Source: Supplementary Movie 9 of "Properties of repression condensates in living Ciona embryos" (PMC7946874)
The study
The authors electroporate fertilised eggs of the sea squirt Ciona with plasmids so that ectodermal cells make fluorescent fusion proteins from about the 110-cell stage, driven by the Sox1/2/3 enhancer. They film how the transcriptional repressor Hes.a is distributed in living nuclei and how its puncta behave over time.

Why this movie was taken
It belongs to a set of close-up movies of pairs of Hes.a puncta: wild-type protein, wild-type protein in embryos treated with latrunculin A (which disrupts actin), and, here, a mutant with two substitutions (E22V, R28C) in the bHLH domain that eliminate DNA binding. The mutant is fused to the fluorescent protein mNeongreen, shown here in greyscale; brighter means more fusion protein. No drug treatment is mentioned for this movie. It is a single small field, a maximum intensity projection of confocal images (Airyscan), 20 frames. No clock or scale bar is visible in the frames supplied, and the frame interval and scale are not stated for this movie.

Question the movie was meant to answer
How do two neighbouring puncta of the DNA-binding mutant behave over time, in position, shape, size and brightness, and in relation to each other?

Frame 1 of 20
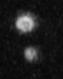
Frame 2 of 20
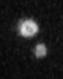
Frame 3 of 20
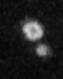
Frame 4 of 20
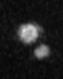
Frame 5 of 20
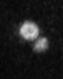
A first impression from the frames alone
The mutant condensate is shell-like: an Hes.a-rich rim around an Hes.a-poor core, before and after fusion. Seen: a dim centre inside a brighter rim recurs in most frames (clear in 2, 3, 5, 10, 11, 13, 16, 17, 20) while the body moves, and blurs in some (4, 9, 14, 15, 19). Known: a maximum projection through a thin hollow shell should include its bright top and bottom, which would hide a core unless axial resolution blurs those caps, so the real depletion could be stronger than it looks. Inference: the mutant cannot bind DNA, so a coat of Hes.a on a chromatin core by its own DNA contact is unlikely. Another material (co-repressor, RNA, a nuclear body) or a vacuole could fill the core, or the fusion protein could be excluded from a dense interior. Airyscan processing can exaggerate rings. A dim core that changes in size and position is harder to explain by processing alone, but does not exclude it.

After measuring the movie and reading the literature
One large mutant repressor droplet looks ringed
In one filmed fusion, the larger droplet of a repressor protein that cannot bind DNA has a middle dimmer than its rim in 17 of 20 frames, but image sharpening of a solid droplet could give such a ring, and no other movie opened shows one consistently.

The deciding test, raw z-planes beside solid beads of the same size, could not be run, so whether this droplet is hollow stays open.

Hes.a normally sits in small puncta on DNA. The E22V,R28C mutant, which cannot bind DNA, makes larger droplets that fuse. The first reader saw that the larger one is ringed. It is: the centre is below 0.90 of the rim in 17 of 20 frames, and averaging centred frames keeps the dip before and after fusion. The small droplet, while separate, has none in 5 of 5 frames. This is one droplet in one event. In frames 1, 2 and 4 the darkest inner point was off-centre.

A repressor-poor core does not follow. Plain blur leaves a solid ball without a ring, but sharpening does not: imaging was Airyscan, processed in ZEN, and in my model a restored solid ball of this size falls to 0.75-0.95 while smaller ones nearly always stay filled. On the other side, simulated solid balls with so deep a dip had edges of at most 5 px, against a measured median of 6.5 px. Motion or a diffuse edge could account for that, and many simulated real cores also had edges too sharp.

The other movies speak against the core or cannot test it. Mutant droplets in Movie 4, 59 detections of radius 7-10 px in that movie, stay at 0.97 or above, though they may be blurred or display-compressed. Mutant puncta in Movie 6 gave a rim peak in about 1 of 108. Wild-type and latrunculin puncta are too small. Fibrillarin, in 0 of 39 detections of radius 7-9 px, shows no dip, which argues against universal ringing; but scale and settings may differ, and weak dips appear in smaller fibrillarin droplets (2 of 108 below 0.90; a check, frame 30).

The source prints this event in Fig. 6 with the ring visible and does not mention it in the text. Figs 2b and 4b show filled mutant puncta, with Groucho overlapping them in 4b.

The nearest known case I opened is TDP-43: mutants unable to bind RNA form mobile nuclear shells. FUS-ERG hollow droplets need their DNA, the reverse. I found no hollow Hes or Groucho condensate. What would be new is only this protein and setting, if the core is real.

My estimate is 55% sharpening ring, 30% real partial depletion, 15% other causes. Nothing here identifies the core's content; raw stacks come first, then Groucho, DNA, RNA and Hsp70 in a resolved droplet.

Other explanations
Noise: rejected; dip survives averaging of 5 and of 6 frames. Saturation: no plateau at 255. Plain blur plus projection of a solid ball: does not give it (0.97-1.00). Movement between slices: may explain variation (frames 9, 14) but should fill a hole (inference); untested. Self-quenching or poor tag maturation in a dense interior: untested. DNA-coated chromatin core: unlikely for a non-binding mutant, though dimers with endogenous Hes are possible; untested. Groucho-filled core: weakly disfavoured; mAp::Gro overlaps the mutant as similar filled discs, Pearson about 0.95, but no ring is resolved there. Nucleolus in the core: tested in the paper for wild type only, with little or no co-localisation. Hsp70-like core: untested.

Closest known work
Nearest, opened in passages: PMC10023653. TDP-43 mutants unable to bind RNA form dynamic nuclear shells (anisosomes) with a TDP-43-void core, reported elsewhere to hold Hsp70. Same: loss of nucleic-acid binding, over-expression, nucleus, mobile. Different: RNA-binding protein, human cells, clear hollow core with 3D views. Left as new, if real: a DNA-binding-dead Hes repressor, in a living Ciona embryo, partly depleted core. PMC7946874 (source, opened): same images, ring not described. PMC12594852 (opened in passages): FUS-ERG hollow droplets with specific DNA in vitro; requires DNA binding, the opposite case. PMC8597291 (opened by keyword): Med15 condensates; no hollow structure in the passages returned. PMC8468574, tau hollow-shell droplets, and PMC10582082, active liquid shells: search abstracts only. No hollow Hes/Groucho condensate found.

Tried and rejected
Pooled fibrillarin profiles at first included clipped droplets; repeated on unclipped ones. First small-ball simulation used an over-wide centre window; redone with noise. At very weak regularisation noise took over, giving some meaningless ratios, including one dip for a 5 px solid ball (0.85). The Movie 6 ratio summary failed (NaN) and the last fibrillarin loop crashed; only completed outputs are used. One Movie 4 detection of 0.15 at radius 5-6 px, unexplained (perhaps the printed time label), is not used. Volume conservation was not used: radii 8.7 and 5.2 px predict 9.3 px merged, 9.5-10.4 measured, within threshold error (inference). My earlier 'two thirds of frames' is replaced by counts, and fibrillarin n is detections, not separate droplets.

